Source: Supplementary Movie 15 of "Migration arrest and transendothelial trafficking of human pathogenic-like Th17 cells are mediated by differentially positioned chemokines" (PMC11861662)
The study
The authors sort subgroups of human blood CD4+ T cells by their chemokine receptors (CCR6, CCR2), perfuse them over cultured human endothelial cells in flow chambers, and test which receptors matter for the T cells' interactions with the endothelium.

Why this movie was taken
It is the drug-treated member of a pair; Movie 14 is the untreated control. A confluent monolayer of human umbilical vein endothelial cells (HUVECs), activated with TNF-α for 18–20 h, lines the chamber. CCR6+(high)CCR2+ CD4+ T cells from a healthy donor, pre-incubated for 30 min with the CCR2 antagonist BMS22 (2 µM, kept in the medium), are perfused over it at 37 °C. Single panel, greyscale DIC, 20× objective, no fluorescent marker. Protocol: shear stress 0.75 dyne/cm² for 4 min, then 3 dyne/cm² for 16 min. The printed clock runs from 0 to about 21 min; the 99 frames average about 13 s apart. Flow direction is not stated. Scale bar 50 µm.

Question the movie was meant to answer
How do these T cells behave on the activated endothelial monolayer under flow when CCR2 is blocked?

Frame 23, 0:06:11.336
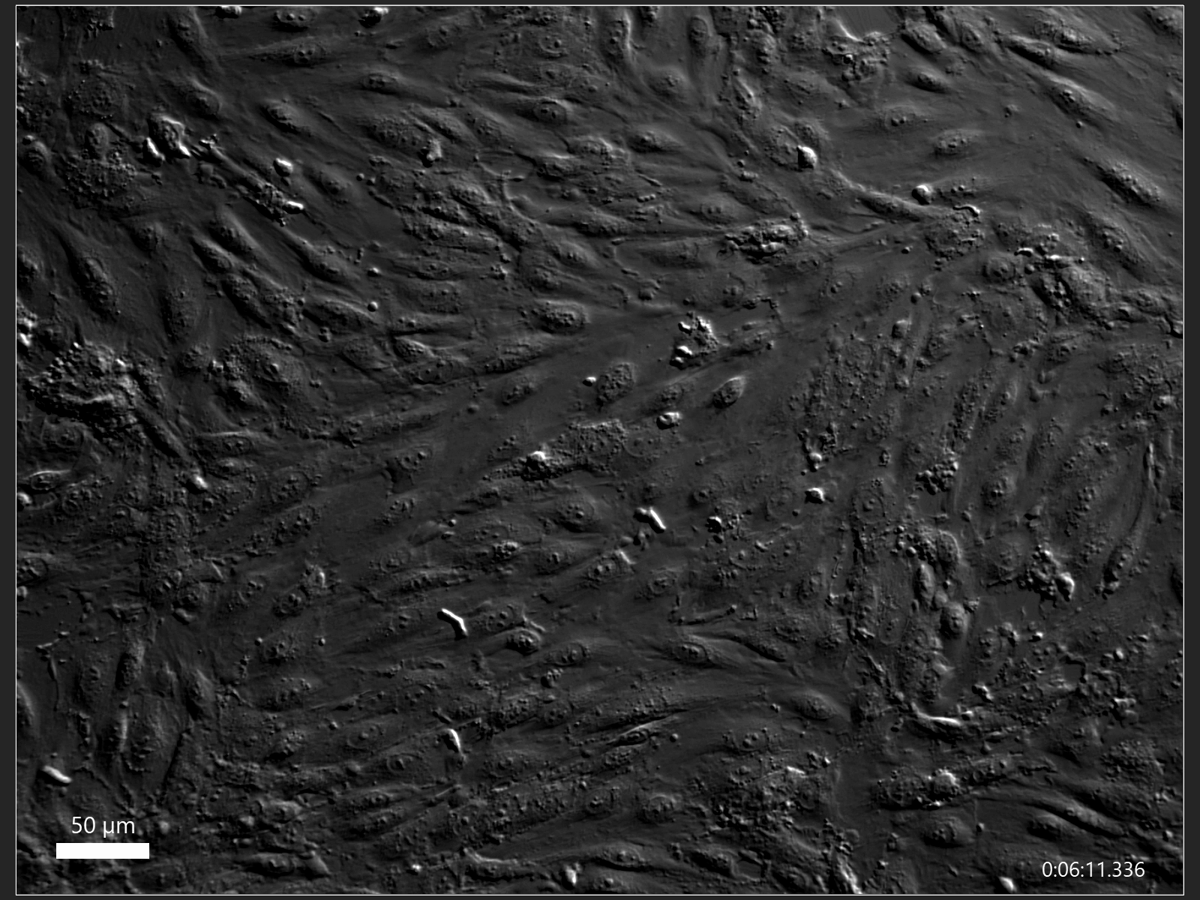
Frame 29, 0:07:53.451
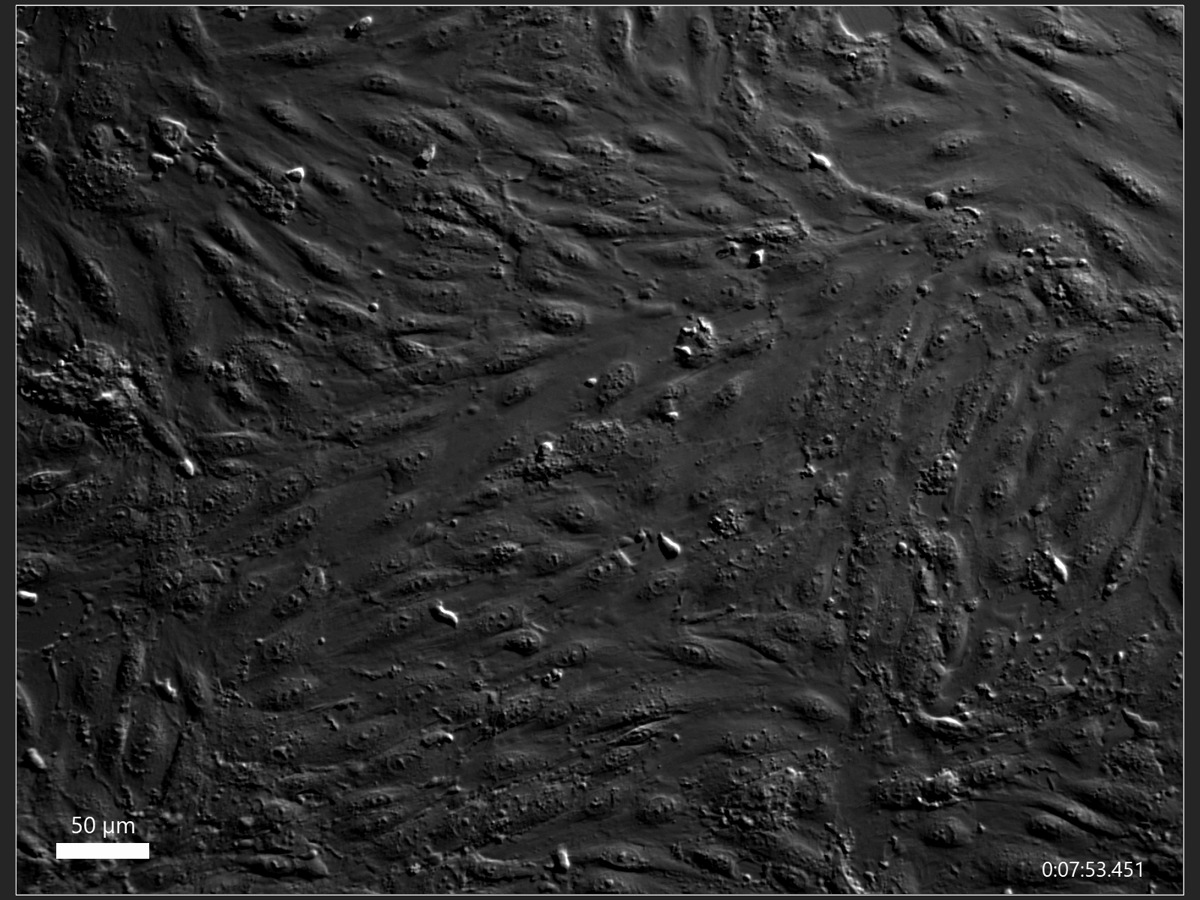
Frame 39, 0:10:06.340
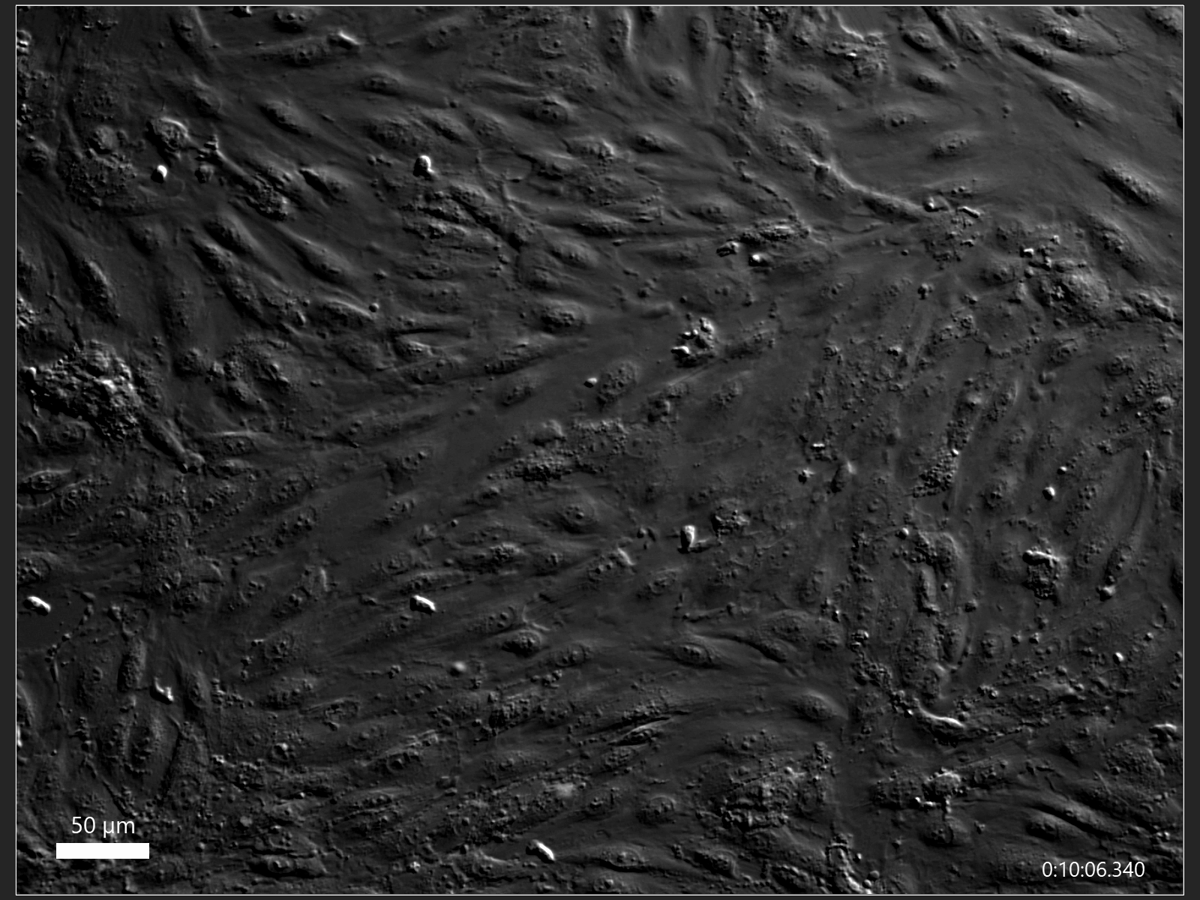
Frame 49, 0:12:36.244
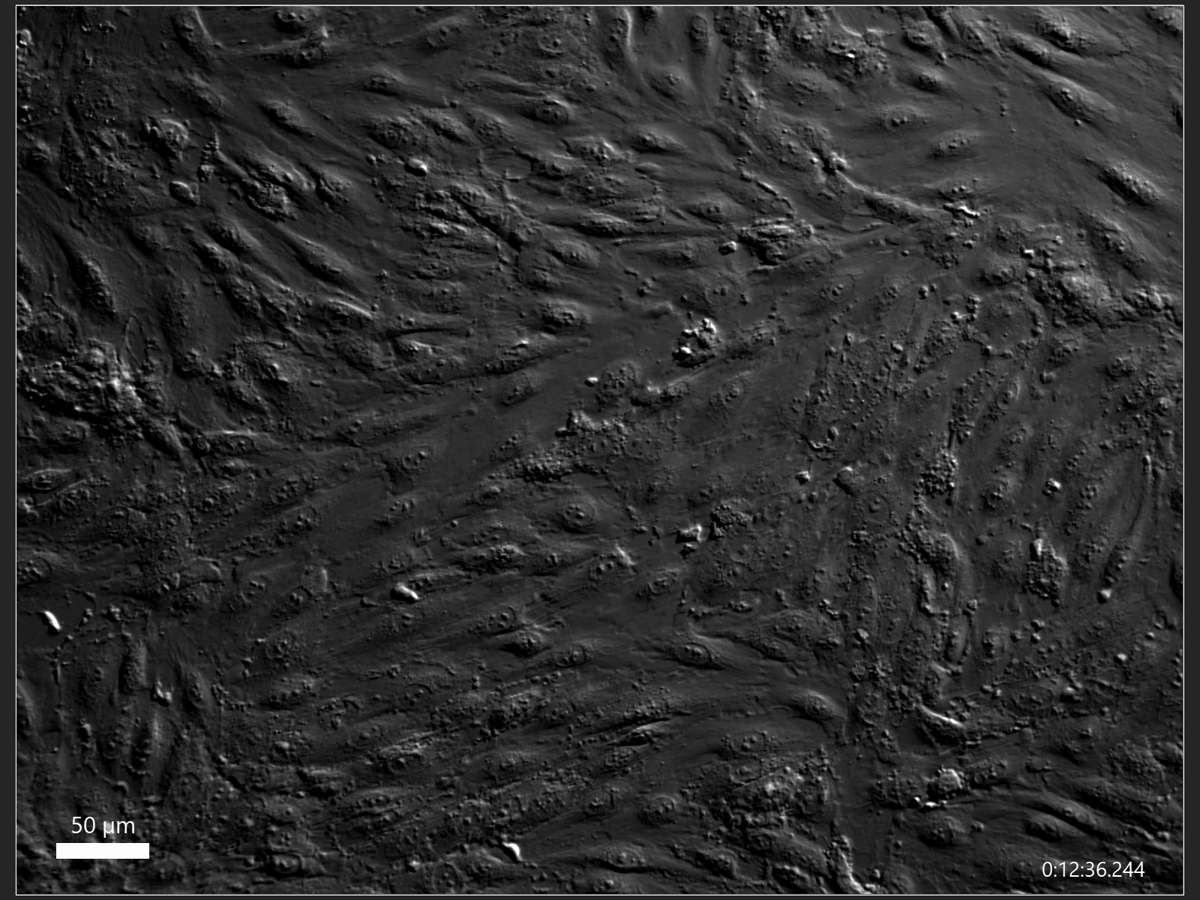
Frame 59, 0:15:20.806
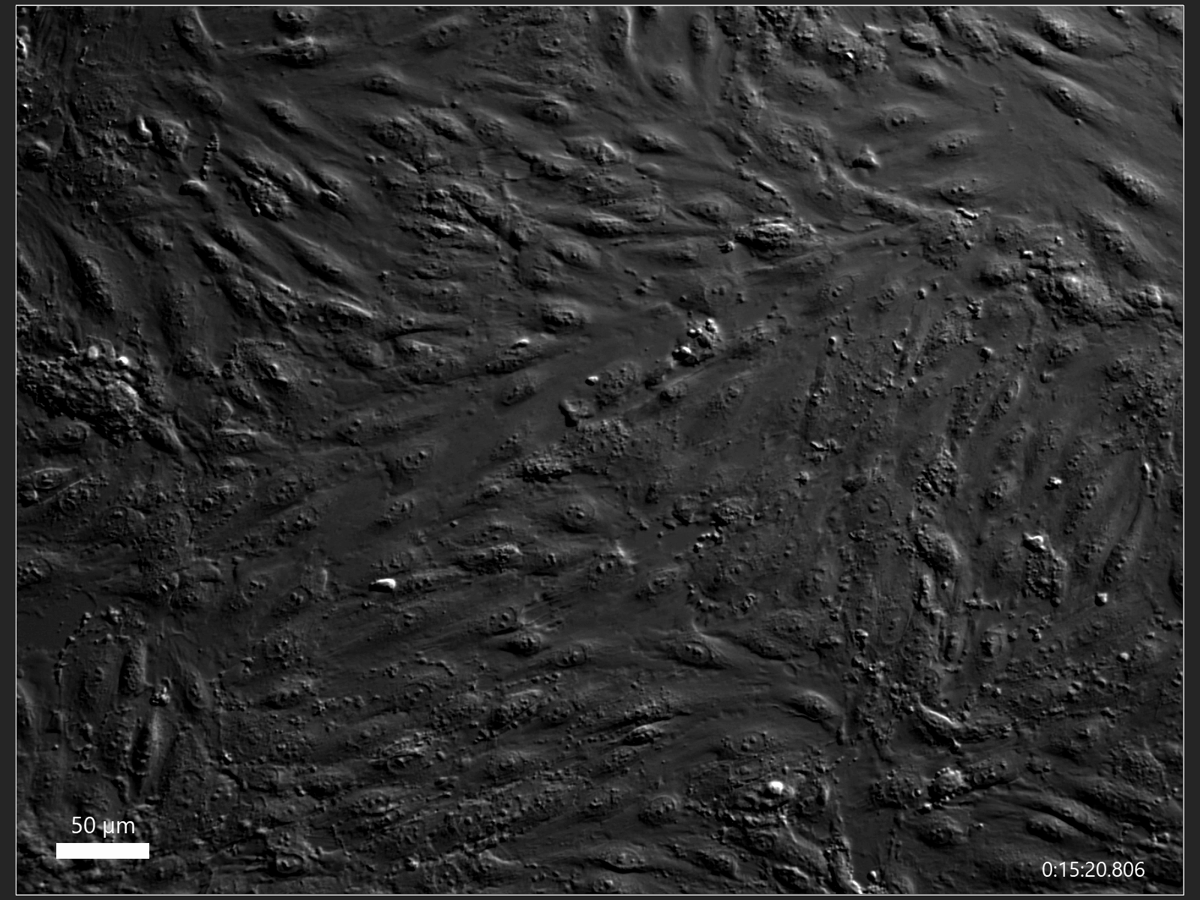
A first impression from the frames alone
About ten T cells probably cross the endothelium despite CCR2 blockade. Frames: one after another, bright compact T cells lose their raised rim while a low lobed outline appears at the same place, over roughly 6:11-15:20. Several outlines can still be followed, and the upper-left one moves away and changes shape. Neighbouring crawlers stay bright, so defocus does not explain this. Known: CCR2 is a candidate exit signal for these CCR6+CCR2+ cells, and the notes cite a MAIT-cell study in which the same antagonist strongly reduced transmigration. Inference: CCR2 may be dispensable for some cells, blockade may be incomplete, another receptor may substitute, or a damaged sheet may be easier to cross. One field cannot show whether the fraction is lowered.

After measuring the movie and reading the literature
Many T cells still cross despite CCR2 block
In the one movie chosen to represent CCR2 blockade on ordinary HUVECs, 8 to 10 of 19 T cells I followed appear to slip beneath the endothelial layer, whereas the paper's graph shows at most about 4 per field doing so.

What cannot be tested comes first. The movie has no depth information, the drug's action cannot be verified from pixels, and no second BMS22 movie on unmodified HUVECs is listed. My scoring by eye was unblinded, from one field.

T cells leaving the blood arrest on endothelium, then slip beneath it. The paper says CCR2 serves that last step, and Movie 15 is its example of CCR2 blockade. The first reader saw about ten cells go under.

The observation holds. Of 19 arrested cells, ten changed clearly from raised bright bodies to low outlines or bulges between about 7 and 15 minutes. In a, b and d a flat lobe appears beside the body, which is drawn into it; outlines a and d can be followed to the end. An automatic tracker with one fixed rule found lost rims in 13 of 19. Eye and tracker agree on 8 of 19. They disagree on i and j (eye only) and l1 and r (tracker only). Bright crawler f kept its rim in the same frames, which excludes defocus. This is the authors' own criterion, stepwise darkening, and an earlier MAIT-cell study confirmed DIC-scored passage by confocal microscopy.

The untreated partner, Movie 14, gives 10 of 18 by both methods. The treated movie may be a little lower, but a single pair cannot show it. Movie 27, also BMS22, gives 0 of 9 by eye and 3 of 24 by tracker, so the method does see cells that stay on top. However, its HUVECs carry a chemokine chimera that itself lowers crossing, so it does not prove the drug works. On dermal endothelium, treated Movie 30 shows no clear crossing in nine positions and control Movie 29 only about two in seven: uninformative.

Fig. 4e plots about 1-4 transmigrated cells per field with BMS22 in all five donors. A small residue is therefore published; 8-10 cells in a "representative" field is not, and the text says TEM was "almost eliminated".

The cause is untested. I think a file that is not an effectively blocked run (wrong label, wrong file or weak drug) is likeliest, then a scoring difference. Genuine CCR2-independent crossing is possible but unlikely, given five plotted donors. Partial re-brightening of d, and fading of r in place, count against reading every darkening as entry. The claim covers these 19 cells only. The decisive check is blind scoring of the raw 4-frames-per-second files of Movies 14 and 15 beside their Source Data rows.

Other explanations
1. Scoring difference: authors used 4 frames per second and Imaris; I was unblinded on frames about 13 s apart. About 25%. For: 2 of my 10 were not called by the tracker. Against: the 8 agreed by both are still about twice the highest plotted count.
2. Real CCR2-independent crossing in this donor or sheet (other receptors, or a disturbed monolayer). About 12%. For: gaps and granular endothelial cells near some entry sites (b). Against: all five plotted donors show near-complete block.
3. Luminal flattening, fading or detachment mistaken for entry. About 13%. For: d re-brightens; r fades in place and passes the tracker rule. Against: outlines move and reshape for minutes; in Movie 30 detaching cells simply vanish (C, D, I).
4. Defocus: rejected; f stays bright in the same frames.

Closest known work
Nearest opened: PMC11861662 (source): same cells, drug, assay; small residual TEM. PMC5869018 (opened; eLife 2018, MAIT cells): similar flow assay, same antagonist and dose, "profound effect on TEM"; it confirmed DIC-scored TEM by confocal. Differs: CD8 MAIT cells, 5 dyn/cm2, opposite outcome to this movie.
Not opened (title and abstract opening only): PMC5810271, T-cell TEM and subendothelial crawling; PMC3076246, CCR2-dependent migration of a cytotoxic T-cell line.
Left as new: only that this one published movie shows 8-10 of 19 cells crossing, against its own graph. No such report met in 4 searches.

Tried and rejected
Whole-field bright-object counting: dominated by debris, rises again late in Movie 15. Reverse transmigration of d: control cell 4 brightens likewise; not claimed. Defocus: rejected. Movie 27 as a clean BMS22 control: rejected, since the chimera alone lowers TEM. Movie 29 versus 30: too few crossings in the control (2 possible of 7) to read a drug effect. Entry delay in 14 versus 15: not tested formally.

